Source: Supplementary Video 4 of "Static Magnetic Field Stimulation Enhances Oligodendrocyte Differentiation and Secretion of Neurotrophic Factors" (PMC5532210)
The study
The authors expose human oligodendrocyte precursor cells (OPCs), derived from induced pluripotent stem cells, to a 0.3 T static magnetic field for 2 h a day over 14 days, and test effects on differentiation, secretion of neurotrophic factors, intracellular calcium and myelination.

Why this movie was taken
It is one of four representative calcium imaging videos. Cultured OPCs are loaded with the calcium dye Fluo-4 AM (green, brighter when calcium rises) and filmed on a confocal microscope. The methods give one image every 5 s for 2 min, which fits the 25 frames here, with 15 mM KCl added at 30 s (about frame 7 if the file is the full recording). The experiments compared field-exposed and unexposed OPCs, each with or without 15 min in 10 µM nifedipine, an L-type calcium channel blocker. The caption does not say which condition this file shows. Single panel; no clock or scale bar is visible in the frames supplied.

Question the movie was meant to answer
Does calcium signal in these cells change after KCl is added, and if so when, in which cells and by how much?

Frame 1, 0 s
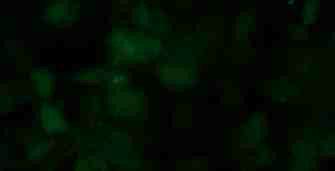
These human oligodendrocyte precursor cells are at rest, with low cytosolic calcium: Fluo-4 shows only dim cell bodies, and no cell stands out as strongly active. A resting cell holds free calcium near 100 nM, over ten thousand-fold below the medium, by pumping it out or into the endoplasmic reticulum. Potassium channels keep the membrane negative, so voltage-gated calcium channels stay mostly shut.

Adding KCl will shrink the potassium gradient and depolarize every cell. In OPCs studied elsewhere, depolarization opens L-type channels, and the calcium that enters can influence migration, differentiation and myelination. An extra 15 mM is a moderate push, so cells with few channels, or with nifedipine-blocked ones, might barely respond. Field exposure could alter this entry, but the condition here is unknown.

Baseline brightness already differs between cells: several rounded or elongated bodies in the left half outshine the faint ones elsewhere. Because Fluo-4 is not ratiometric, this may reflect dye loading, thickness or focus as much as calcium, so each cell must be compared with itself. A tiny bright cluster between neighbouring cell bodies is probably a process, debris or dye trapped in organelles; one frame cannot show a calcium event. Heavy compression hides fine processes.

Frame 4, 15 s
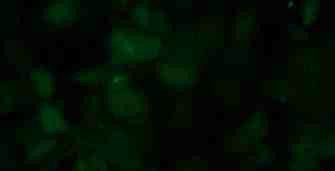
The precursor cells stay at rest: through 15 s each cell body keeps roughly its starting Fluo-4 brightness, and the small differences between images go up and down without a trend, as compression flicker would. A flat signal means calcium leaking into the cytosol is balanced by calcium pumped out or into stores. No cell shows a spontaneous transient lasting several seconds, although one much shorter than the 5 s sampling interval could be missed.

The tiny bright cluster beside the large cell body persists in the same place, which argues against a brief local calcium release and fits a fixed structure, such as dye held in organelles, a process tip or debris.

KCl is due only at 30 s, so this quiet says nothing yet about L-type channels, nifedipine or field exposure. It does provide a usable baseline: the dye shows no obvious bleaching and the cells hold position, so a later sustained rise could be judged against each cell's own level.

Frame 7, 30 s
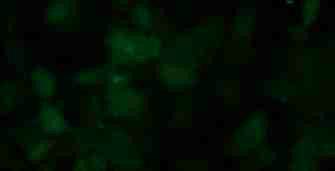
The precursor cells are still at resting calcium at 30 s, the nominal moment of KCl addition: no cell body has brightened beyond the flicker already present before. The elongated cell at the lower right looks a little fuller at 25 and 30 s than at 20 s, but the difference is too small to call a calcium rise.

The lack of response here is not yet evidence of blocked or missing L-type channels. Once potassium reaches a cell, its membrane should depolarize almost at once and voltage-gated channels open within milliseconds, so any delay would mostly reflect KCl mixing through the medium, plus the 5 s sampling. This image may well precede the cells' exposure. The cells also stay in place and in similar focus, so no disturbance from pipetting is evident. The next few images are the real test: channel-driven entry should raise Fluo-4 across whole cell bodies, in many cells nearly together.

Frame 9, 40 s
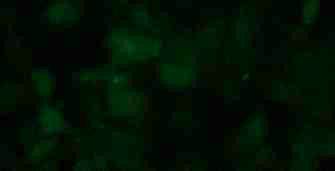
The precursor cells have not mounted a calcium response by 40 s, although the added solution has probably just reached them. The dim areas between cells lift abruptly in this image, while the best-loaded cell bodies keep their 30 s Fluo-4 level or dim slightly. Light rising in cell-free areas cannot be cytosolic calcium; a small optical change or loose dye stirred up by the addition is likelier. A speck at the upper edge vanishes in the same image as another appears among faint cells, which fits disturbed medium. One rounded cell beside the central group looks brighter, but much of that gain is shared with its surroundings.

The three companion recordings show the same lift between 35 and 45 s. In two of them some cells flash to several times their resting brightness in that image or the next, so cells in this system can answer within seconds of it.

If 15 mM is added to about 5 mM potassium, the potassium equilibrium potential moves from roughly −90 to −50 mV; neurons in 20 mM potassium were measured near −37 mV (PMC7711227), where L-type channels can open. Weak depolarization, few channels, nifedipine or uneven mixing could each explain the silence here.

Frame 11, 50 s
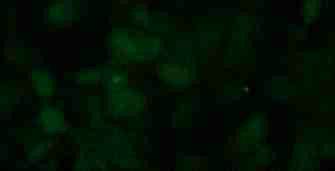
The precursor cells still show no calcium rise at 50 s, 20 s after the nominal KCl addition. The elongated cells near the left edge hold their Fluo-4 level within flicker. The paired cell bodies in the central group have instead lost about a tenth of theirs since 40 s, more than their earlier wavering. A fall is the wrong direction for channel-driven entry; a slight focus change when the solution was added is likelier than a real drop in calcium. The rounded cell that looked brighter at 40 s has slipped back, so that was not the start of a response.

A response is unlikely to have been missed between images. L-type channels inactivate slowly, and in other cells sustained potassium depolarization typically raises calcium for many seconds. Either little calcium is entering, or pumps and exchangers clear it before Fluo-4 can report it.

The speck among the faint cells shifts position in each image while the cells stay put, which supports loose debris in moving medium. With the lift at 40 s, this makes it likely that solution has reached the field, though the potassium level at the cells is unknown. Blocked or sparse channels now fit better than simple late arrival.

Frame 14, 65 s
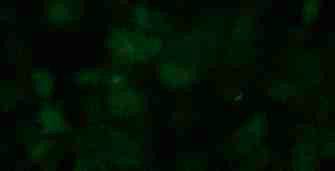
The precursor cells remain near resting calcium through 65 s, 35 s after the nominal KCl addition. No cell body shows a sustained Fluo-4 rise, and the large cell beneath the bright cluster looks, if anything, slightly dimmer at 65 s, within flicker. No signal spreads from cell to cell either, so nothing suggests that a small calcium entry is being amplified by release from the endoplasmic reticulum.

The silence fits weak depolarization, sparse or nifedipine-blocked L-type channels, or clearance keeping pace with entry. A modest rise is not excluded: going from 100 to 150 nM should brighten Fluo-4 by roughly a third, which compression could hide in cells this dim. Nor have these cells yet shown that their dye can report a large rise.

Slow mixing becomes less convenient as an explanation but is still possible: the loose speck creeps only a fraction of a cell length in 15 s, giving no sign of vigorous flow.

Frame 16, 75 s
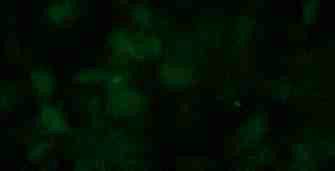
The precursor cells remain close to resting calcium at 75 s, 45 s after the nominal KCl addition. The large cell beneath the bright cluster looks slightly brighter at 70 and 75 s, but it had just dipped at 65 s, so this is more likely a return to its usual level than calcium entry. The rounded cell beside the central group brightens at 70 s and fades by 75 s, again within flicker, and no neighbours rise with either cell.

Potassium channel content could matter here. In OPCs studied elsewhere, Kir4.1 channels help hold the membrane near the potassium equilibrium potential; cells with few of them would depolarize less when potassium rises. That is a guess for these cells, and it adds to rather than replaces sparse or blocked L-type channels.

The slim cell body now seems to reach the bright cluster, perhaps along a process, but compression could create that link.

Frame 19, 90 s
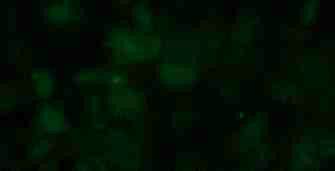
The precursor cells stay near resting calcium through 90 s, a full minute after the nominal KCl addition. The large cell beneath the bright cluster dims at 90 s while the rounded cell beside the central group brightens slightly. Such small, opposite shifts in near neighbours do not look like a shared depolarization, and both are within flicker. The slim cell's apparent link to the cluster also fades in and out, so it remains weak evidence for a process.

L-type channels need not be the only route. OPCs studied elsewhere also have T-type channels, which nifedipine at most partly blocks, but these inactivate within tens of milliseconds. If potassium rose slowly here, they could have inactivated without passing much calcium. L-type channels should tolerate a slow rise better, so continued silence still points to weak depolarization, few available channels, or block, without distinguishing among them.

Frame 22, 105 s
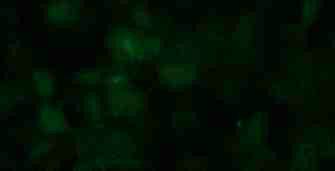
Two precursor cells now begin to depart from an otherwise quiet population, more than a minute after the nominal KCl addition. A slender, previously faint cell flanking the large cell beneath the bright cluster brightens from 95 s and by 105 s is about 30% above its level over the previous minute. The left cell of the central pair then brightens in its middle at 105 s, beyond the wavering it showed since 50 s. A fainter patch was already there at 90 and 95 s, and its partner does not brighten with it. The large cell and the rounded cell beside the group only waver.

The two cells are not adjacent and start about 10 s apart, so this is not a shared depolarization. Local calcium entry or store release in each is possible; OPCs make spontaneous local transients without voltage change (PMC13318057). A cell shifting into focus could look the same.

Sustained depolarization might also raise calcium by driving the sodium-calcium exchanger backwards, a route nifedipine should largely spare. In mouse OPCs, though, exchanger block did not reduce calcium signals evoked by brief depolarization (PMC5052029), so the lack of a field-wide climb does not settle whether these cells depolarized.

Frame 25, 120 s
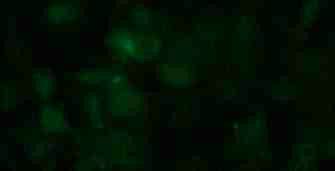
Two precursor cells now hold raised Fluo-4 while the rest of the population stays quiet. In the left cell of the central pair the bright patch lasts from 105 through 120 s and is strongest in the last two images, about a third above its level over the preceding minute and a fifth above its starting level. The slender cell flanking the large cell stays about a third above its earlier level to the end.

The patch stays near the border with its partner, which does not brighten; the far side of its own cell hardly changes, and no wave crosses either cell. A late, local calcium rise is plausible, perhaps from store release or a small entry through the membrane. A slight change in cell shape or focus, or dye collecting in an organelle, could look the same. The field has not shifted sideways, which rules out sideways drift but not a local change in height.

The other cells stay near rest 90 s after nominal KCl addition. In two companion recordings, responding cells rose several-fold within seconds of the addition; here there are only two weak, late rises. That fits nifedipine block, but equally few channels or weak depolarization, and the movie alone cannot identify the condition or any field effect.

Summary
These human oligodendrocyte precursor cells keep resting calcium low by balancing leak against pumping, while potassium channels hold the membrane negative. Raised potassium should depolarize them and, if enough L-type channels open, let calcium in, which Fluo-4 would report as brightening of whole cell bodies.

From 0 to 35 s the cells stay dim and steady, giving a usable baseline. At 40 s the dark areas between cells lift abruptly and loose debris moves, probably marking the added solution, yet no shared rise follows: individual cells waver out of step, and the central pair dims by about a tenth by 50 s. From 95 s a slender cell flanking the large cell brightens, and from 105 s the left cell of the central pair holds a bright patch near its partner. The other cells stay near rest.

Thus the population shows no detectable calcium response in the 90 s after nominal addition. Sparse or nifedipine-blocked L-type channels, weak depolarization or efficient clearance could each explain this; slow mixing is less likely.

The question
The movie answers the question for the population: comparing 0 and 30 s with 65 and 90 s shows no shared calcium rise after KCl. Two cells brighten late, each by about a third over its level in the preceding minute: one from 95 s, one locally from 105 s. That is 65 to 75 s after nominal addition, late for a direct channel response, so KCl may not be the cause. Compression, dim cells and non-ratiometric dye make these sizes approximate and could hide modest rises elsewhere.

The companion recordings help. All three show a similar lift in dark areas between 35 and 45 s. In two, some cells rise several-fold within seconds and others join over about 30 s; the third shows the lift without a response, like this one. So the dye and protocol can report a large rise. With two of the four conditions in nifedipine, the two silent recordings may be that pair, but this is a guess from the pattern. No field effect can be read from this file.

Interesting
First, the late patch lies where a fainter spot was already visible at 0 and 30 s, and the slender cell was faintly visible too. They might be sites of calcium release, dye-filled organelles or focus changes. I have low confidence that either is calcium. A co-loaded calcium-insensitive dye, faster imaging and store depletion with thapsigargin would help separate these.

Second, the partner cell does not brighten with the patch; at 120 s its centre looks dimmer than its rim. If the patch is calcium, the signal is not passing detectably between them, perhaps because coupling is weak; the dim centre could be the nucleus or compression. Confidence is low. Dye transfer, a nuclear stain and z-stacks could test this.

Third, baseline Fluo-4 differs persistently between cells. This could reflect mixed maturation or resting calcium, but dye loading is at least as likely. The difference is clear, its cause is not. Ratiometric Fura-2 followed by PDGFRα and O4 staining would test it.

